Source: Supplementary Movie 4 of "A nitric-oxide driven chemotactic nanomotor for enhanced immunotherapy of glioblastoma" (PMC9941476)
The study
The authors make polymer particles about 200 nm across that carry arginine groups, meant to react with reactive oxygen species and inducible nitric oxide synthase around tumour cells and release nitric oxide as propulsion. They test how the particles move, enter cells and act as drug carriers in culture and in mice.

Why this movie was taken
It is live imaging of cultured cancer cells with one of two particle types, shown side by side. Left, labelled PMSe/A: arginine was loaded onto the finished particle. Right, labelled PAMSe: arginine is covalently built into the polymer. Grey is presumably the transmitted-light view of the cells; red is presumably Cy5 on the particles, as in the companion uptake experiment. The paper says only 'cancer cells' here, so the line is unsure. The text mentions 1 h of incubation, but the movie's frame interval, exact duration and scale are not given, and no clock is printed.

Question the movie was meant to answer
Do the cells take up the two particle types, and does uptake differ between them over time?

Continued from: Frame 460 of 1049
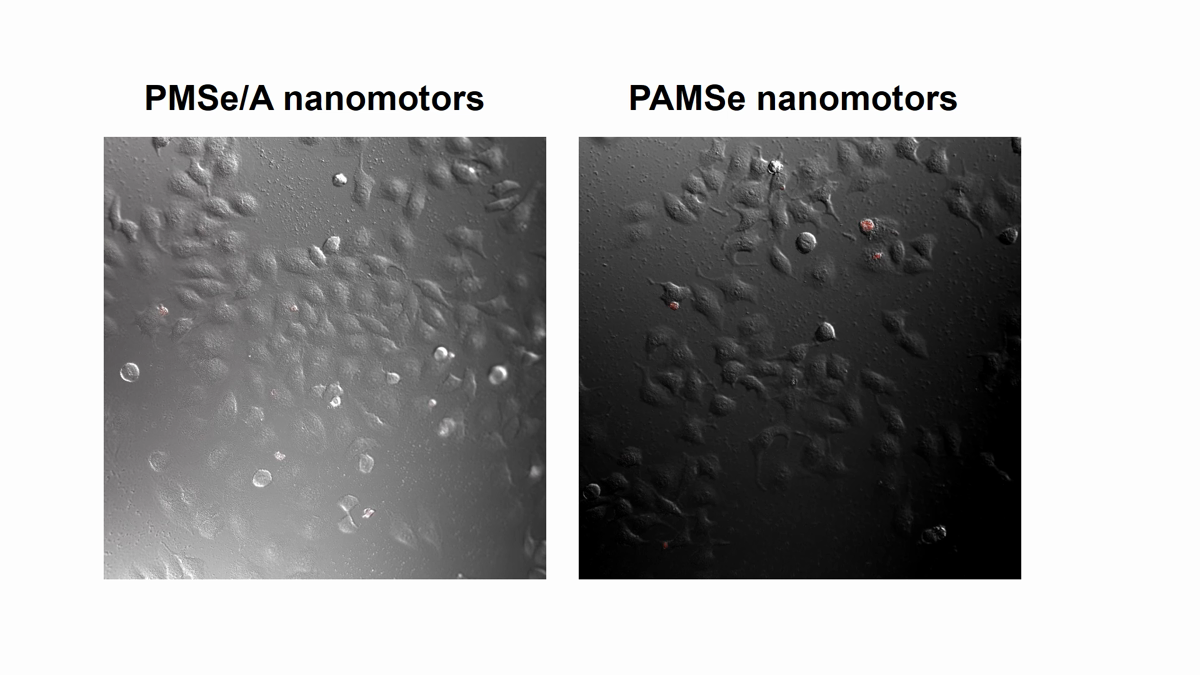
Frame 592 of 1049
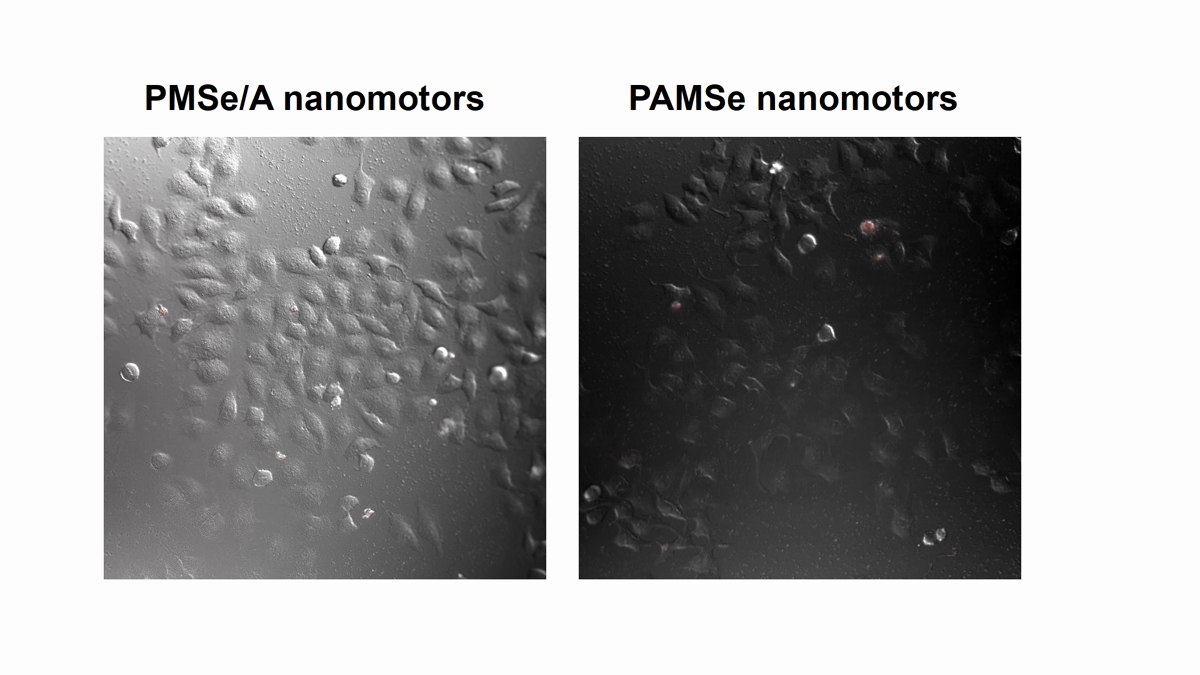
The PAMSe cells now begin to evolve, and show a first hint of wider particle association but not convincing uptake. From about frame 557, faint Cy5 appears over a cell just above the lower cluster and as a streak beside the brightest upper body. All established bodies brighten with them, and all pale together in one step near frame 575 as the light roughly doubles, so detection sets much of this. The cell and streak remain weakly visible afterward; a speck beneath the bright debris near the upper cells, labelled from the start, is lost. No growing perinuclear clusters support endosomal loading.

This panel starts to change at about frame 527, just as the PMSe/A panel stops, so its earlier stillness was a held image, and the two runs are shown one after the other. Its attached layer fades and then partly reappears in place but blurred, which light and focus explain better than detachment.

Before stopping, the PMSe/A cell beside labelled debris drew in further to a sharp star shape and the gap in the island widened slightly. Cy5 stayed on the same damaged-looking bodies and one island granule. The two cultures must therefore be compared by progress through each run, not side by side.

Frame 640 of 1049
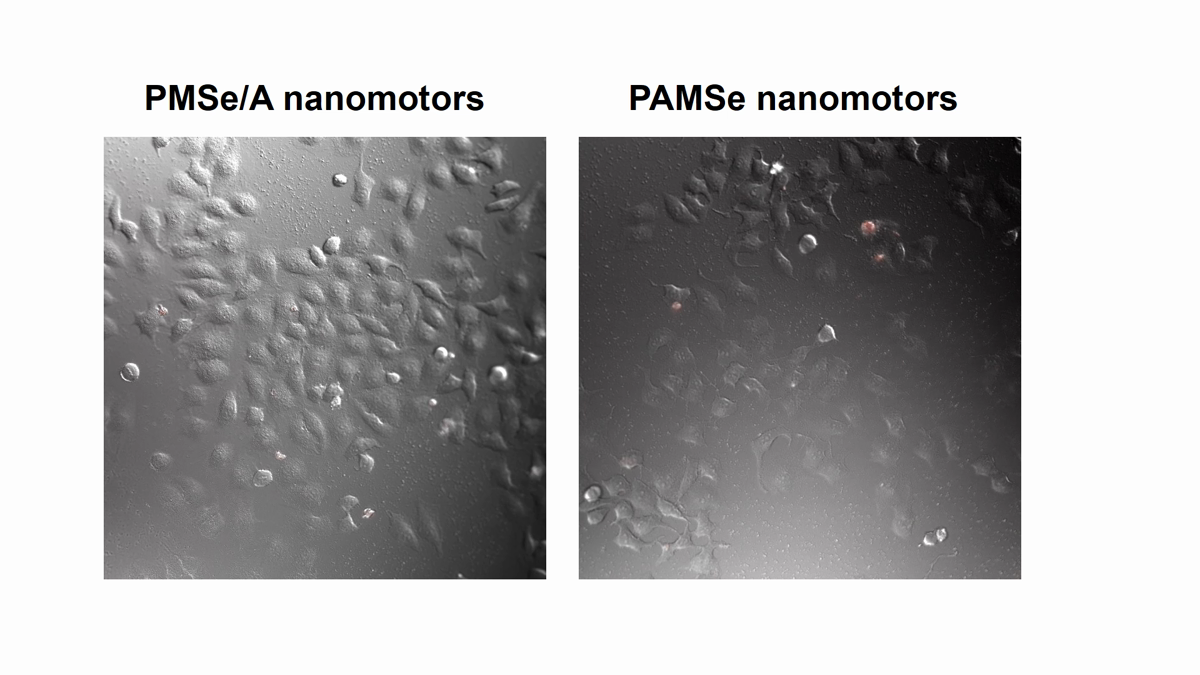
The PAMSe cells show persistent, weak particle association but still no convincing internalisation. Faint Cy5 remains over a cell just above the lower cluster, which makes chance noise less likely there, yet it neither spreads through that cell nor gathers around a nucleus. Surface-bound particles or a few early endosomes would both fit.

Cy5 strengthens on the established upper bodies, and a small streak beside the brightest becomes clearer, mainly midway through the interval. A weak Cy5 haze appears across the whole field, including cell-free areas, at about the same time. Separate bodies would not be expected to bind particles in such synchrony, so a detection or background change is more likely, though free particles in the medium could contribute.

The attached PAMSe cells become easier to see as light returns, with processes and neighbours in place, supporting the earlier view that they had not detached. The PMSe/A cells and their label are essentially unchanged, so any PAMSe advantage remains tentative.

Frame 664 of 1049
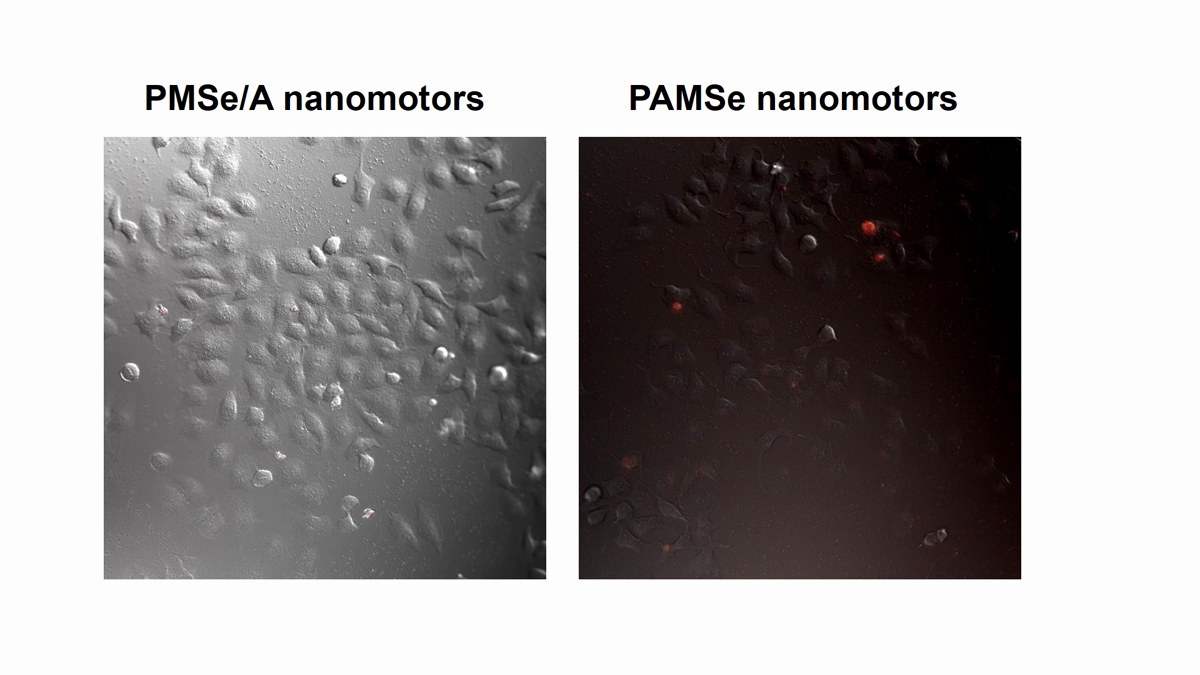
The PAMSe culture now shows that many spread cells already carry particle label. As transmitted light first rises and then falls steeply, Cy5 pales and then stands out on the same upper bodies, on the cell just above the lower cluster and on a spot within that cluster. In the last dark frames, weak compact patches also appear over many attached cells in the upper, central and lower culture, a few of them faintly visible just before the final drop. Endocytosis would not load separate cells in step with the lamp, so the label was probably there already and is now unmasked.

Cy5 over the cell above the cluster looks spread across its body, which strengthens the case for real association, though a damaged, leaky cell would look similar. The haze also fills cell-free areas, consistent with free particles or detector background. The patches stand only slightly above it, so whether they are endosomes or surface-bound clumps is open.

The PMSe/A panel is a held, brightly lit image. The PAMSe patches were themselves invisible under comparably bright light shortly before, so the absence of patches in the held PMSe/A image does not show absence of uptake.

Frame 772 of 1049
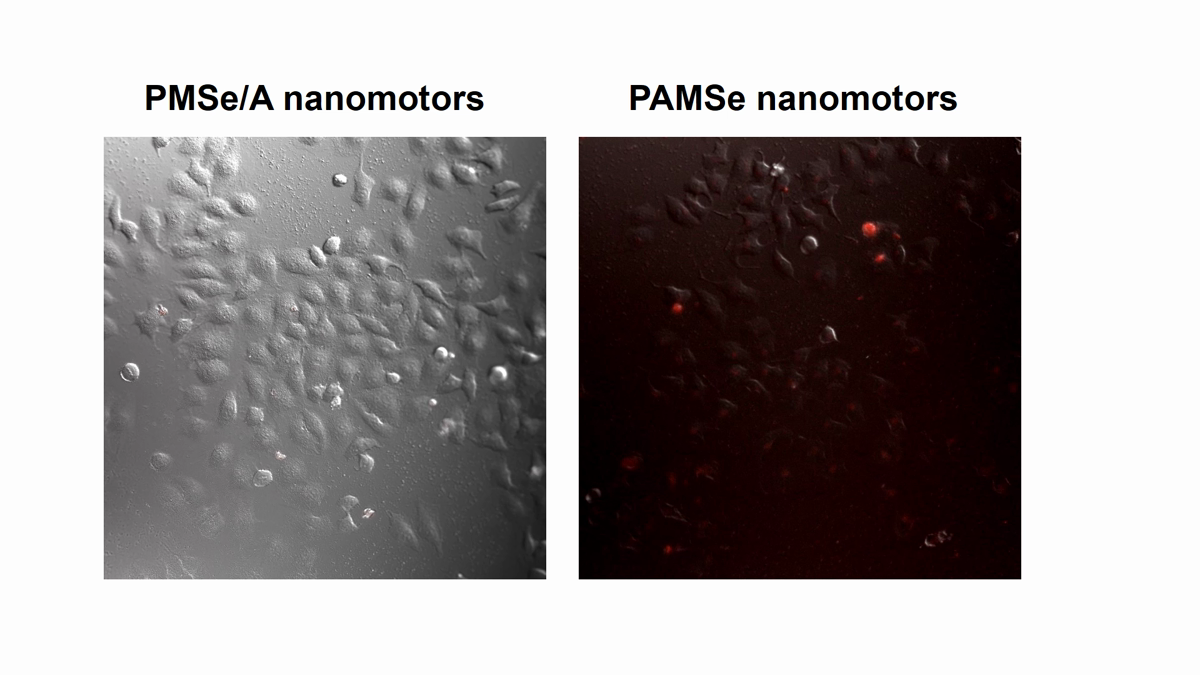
Most spread PAMSe cells now show particle label as one compact patch beside the nucleus. While light and focus are good, from about frame 690 to 750, these patches lie within sharp, intact outlines in the upper group, the central group and the lower right; many cells of the lower cluster carry less. A single juxtanuclear patch in so many cells is what particles gathered in late endosomes or lysosomes would give, as reported for 200 nm latex in other cells (cited in PMC3164619). Surface clumps should not favour the nucleus so regularly, though depth is not resolved.

Patch signal roughly doubles, but mostly in steps near frames 713 and 739 that haze and labelled debris share. Between those steps it hardly rises, so most of the apparent loading speed is a detection change.

One of two bright rounded bodies toward the lower right breaks into lobes without gaining strong Cy5, as a blebbing, dying cell would. No spread cell clearly migrates or rounds up.

At a similar stage of its run and similar dimness (about frames 135 to 189), the PMSe/A culture had only about eight labelled sites, against nearly ninety here. PAMSe association is therefore clearly greater, although focus there was drifting above the cells.

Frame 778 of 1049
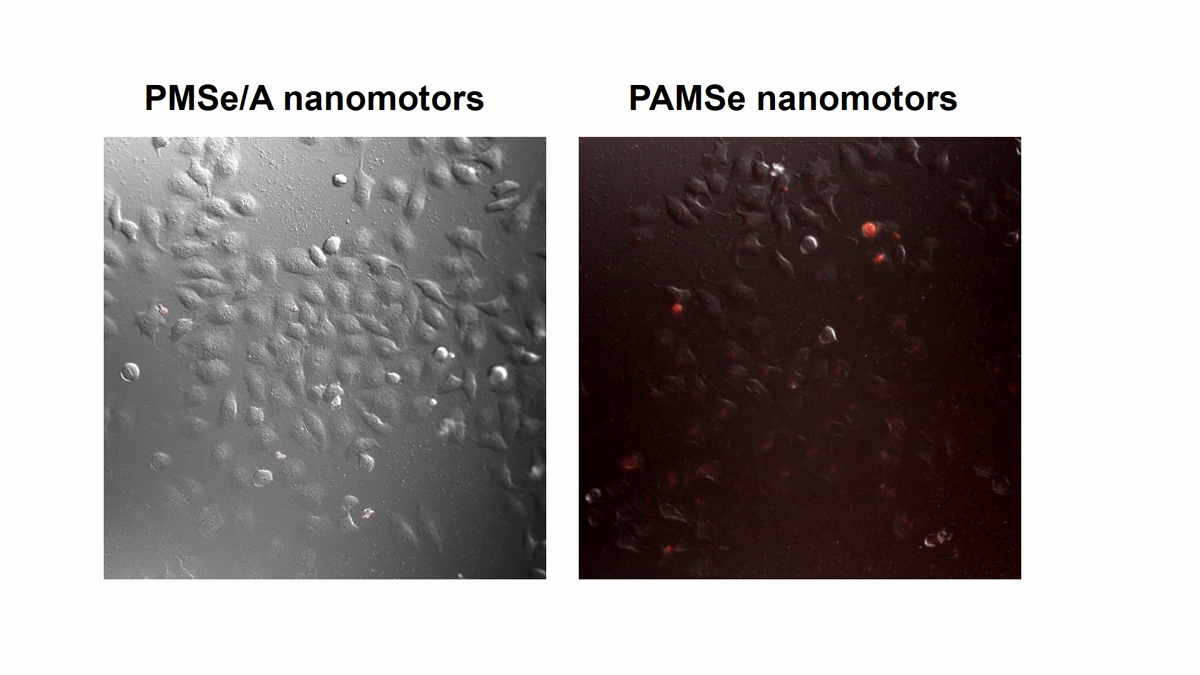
The PAMSe cells keep the particle label they showed before, with no further uptake visible in these few frames. Transmitted light returns slightly, so the Cy5 patches look paler, but those in the upper and central groups, the lower cluster and the lower right of the culture stay in place. Simultaneous particle release from so many cells is unlikely; the lighter background is probably diluting the overlay.

The same light brings back the cell outlines, and several patches fall within them, mostly as one compact area smaller than the cell. This agrees with the juxtanuclear position seen when the cells were sharper, and favours particles held in endosomes or lysosomes, but single vesicles are not resolved and surface aggregates are not excluded. The upper cells carry patches about as often as those elsewhere, so distance from the lower culture does not set which cells are labelled.

The PMSe/A panel is held and brightly lit, so it adds nothing to the comparison here.

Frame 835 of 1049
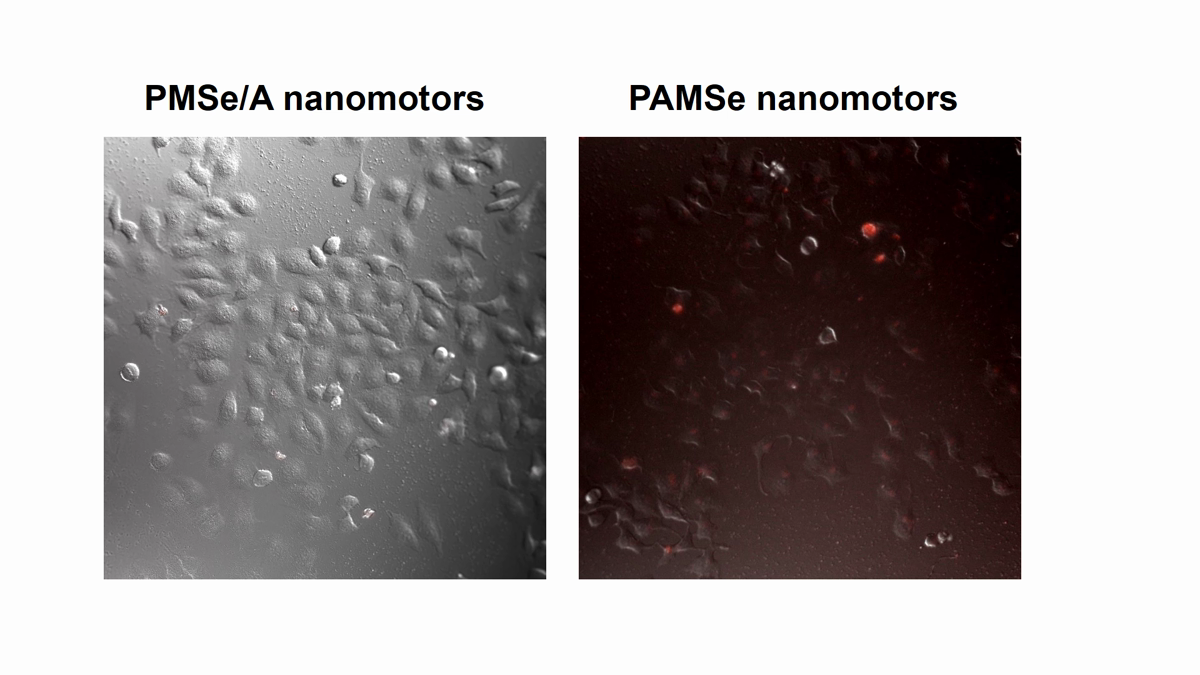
The PAMSe cells keep their particle label without a clear further rise, and it stays tied to attached cells. As light and focus move toward the lower culture, outlines and long processes emerge around patches that were already there. Many central and lower cells carry one compact Cy5 area within a spread, intact-looking body, so association is not confined to damaged cells. Clustered endosomes fit this best, but these images do not resolve depth.

Association is uneven: many well-outlined cells in the lower cluster show little Cy5 beyond the persistent spot and faint patches, although the lighter background probably hides some. Upper cells dim in place, yet their small patches remain detectable and their labelled bodies stay bright, so this is not detachment. No spread cell clearly migrates or rounds up.

The bright, blebbed body within the upper group separates into several distinct shiny lobes and carries no Cy5 above its surroundings. It is probably an apoptotic cell whose membrane still keeps particles out, which shows that a dying cell is not necessarily a labelled one.

The PMSe/A panel remains a held, brightly lit image, so it still cannot serve as a fair comparison.

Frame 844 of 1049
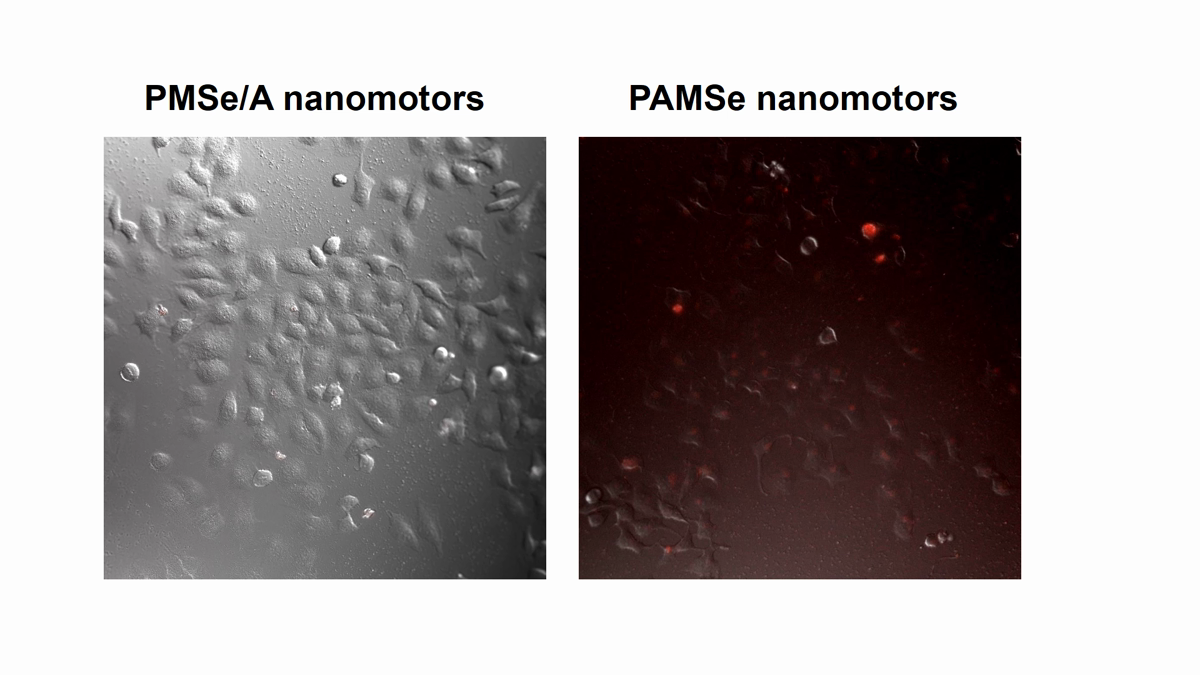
The PAMSe cells show no convincing new uptake in these few frames. Cy5 rises across the whole lower culture in a step of one or two frames, including the cell-free ground, as transmitted light falls after a brief brightening. Particles diffusing in and being endocytosed would not reach cells and empty areas together, so a change in detection or background is more likely than free particles arriving.

The compact patches in the central cells, the cell above the lower cluster and those toward the lower right stay in place, but gain little contrast over the reddened background. Their persistence supports real association, while still not separating endosomes from surface aggregates. Well-outlined cells of the lower cluster remain mostly unlabelled apart from the established spot, so association is still uneven. Processes and outlines hold their positions, with no sign of rounding or retraction.

The PMSe/A panel is unchanged, so the comparison has not advanced.

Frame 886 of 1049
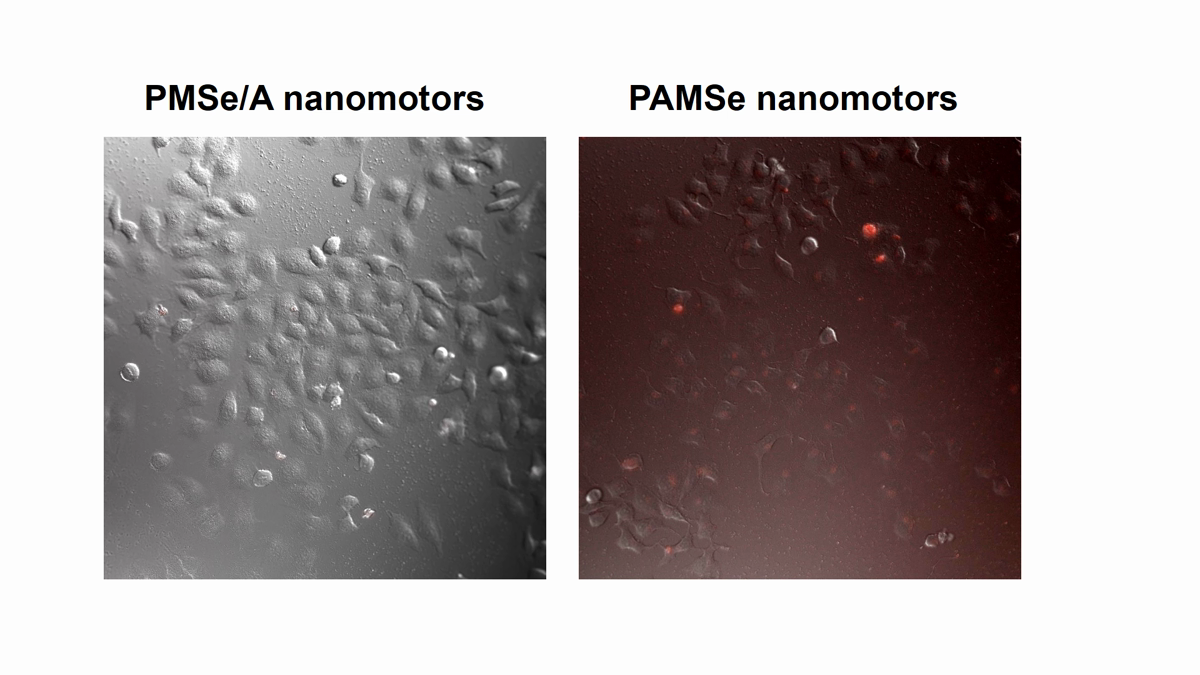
The PAMSe culture shows a dying cell losing its shape while the living cells keep their label. In the upper group, the shiny lobes of the blebbed body merge and dull from about frame 865, and a smooth, clear bubble swells from it over some twenty frames. In other cells, apoptotic cells that are not cleared go on to permeabilise their membrane (secondary necrosis, PMC8720079), and ballooning of this kind would fit that change. The body still carries no Cy5 above its surroundings, so particles have not yet entered or bound it in quantity.

Around it, a crowded group of spread cells emerges with sharp borders and processes as focus and light return; they had never detached. Most carry a small compact Cy5 patch beside the nucleus, much as the central cells do, so bright light had been hiding label here and association is widespread. A smooth rounded cell next to them stays unlabelled.

Patches in the lower cells stay in place but pale as the background lightens, more likely dilution than particle release. Juxtanuclear placement favours endosomes, though surface label is not excluded. The PMSe/A panel is unchanged.

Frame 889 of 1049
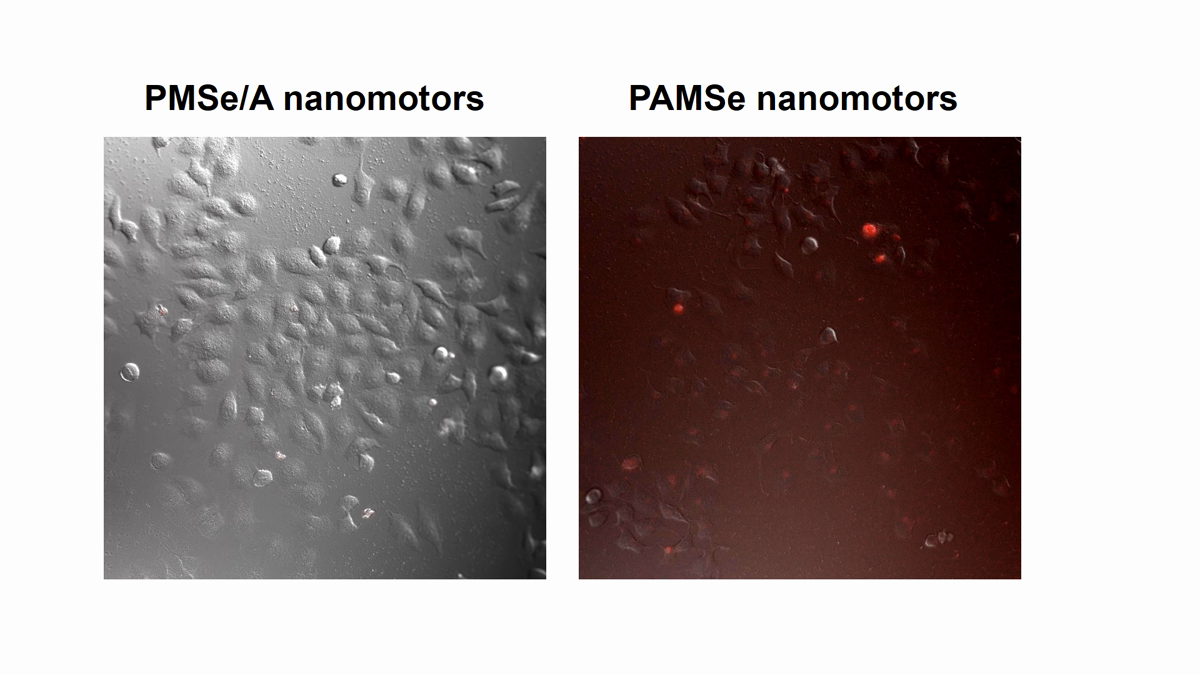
The PAMSe cells neither gain nor lose particle label over these three frames. Cy5 patches in the upper and central cells, the cell above the lower cluster and the cells toward the lower right keep their positions and compact shapes as transmitted light drops and the haze rises over cells and empty ground together. Endocytosis would not act this fast or in cell-free areas, so this is another detection or background step. The paling I noted just before was therefore dilution, not particle release.

The dimmer light also gives a small test of masking. Many cells in the lower cluster, still outlined, show little beyond the ground beside them apart from the established spot, whereas most upper cells keep a small patch near the nucleus. This supports real variation between cells, though between neighbourhoods of similar cells and not simply from the top to the bottom of the culture; the raised haze could hide weak signal.

The ballooned body in the upper group has dulled and keeps its clear bubble, still without Cy5 of its own. The PMSe/A panel is unchanged.

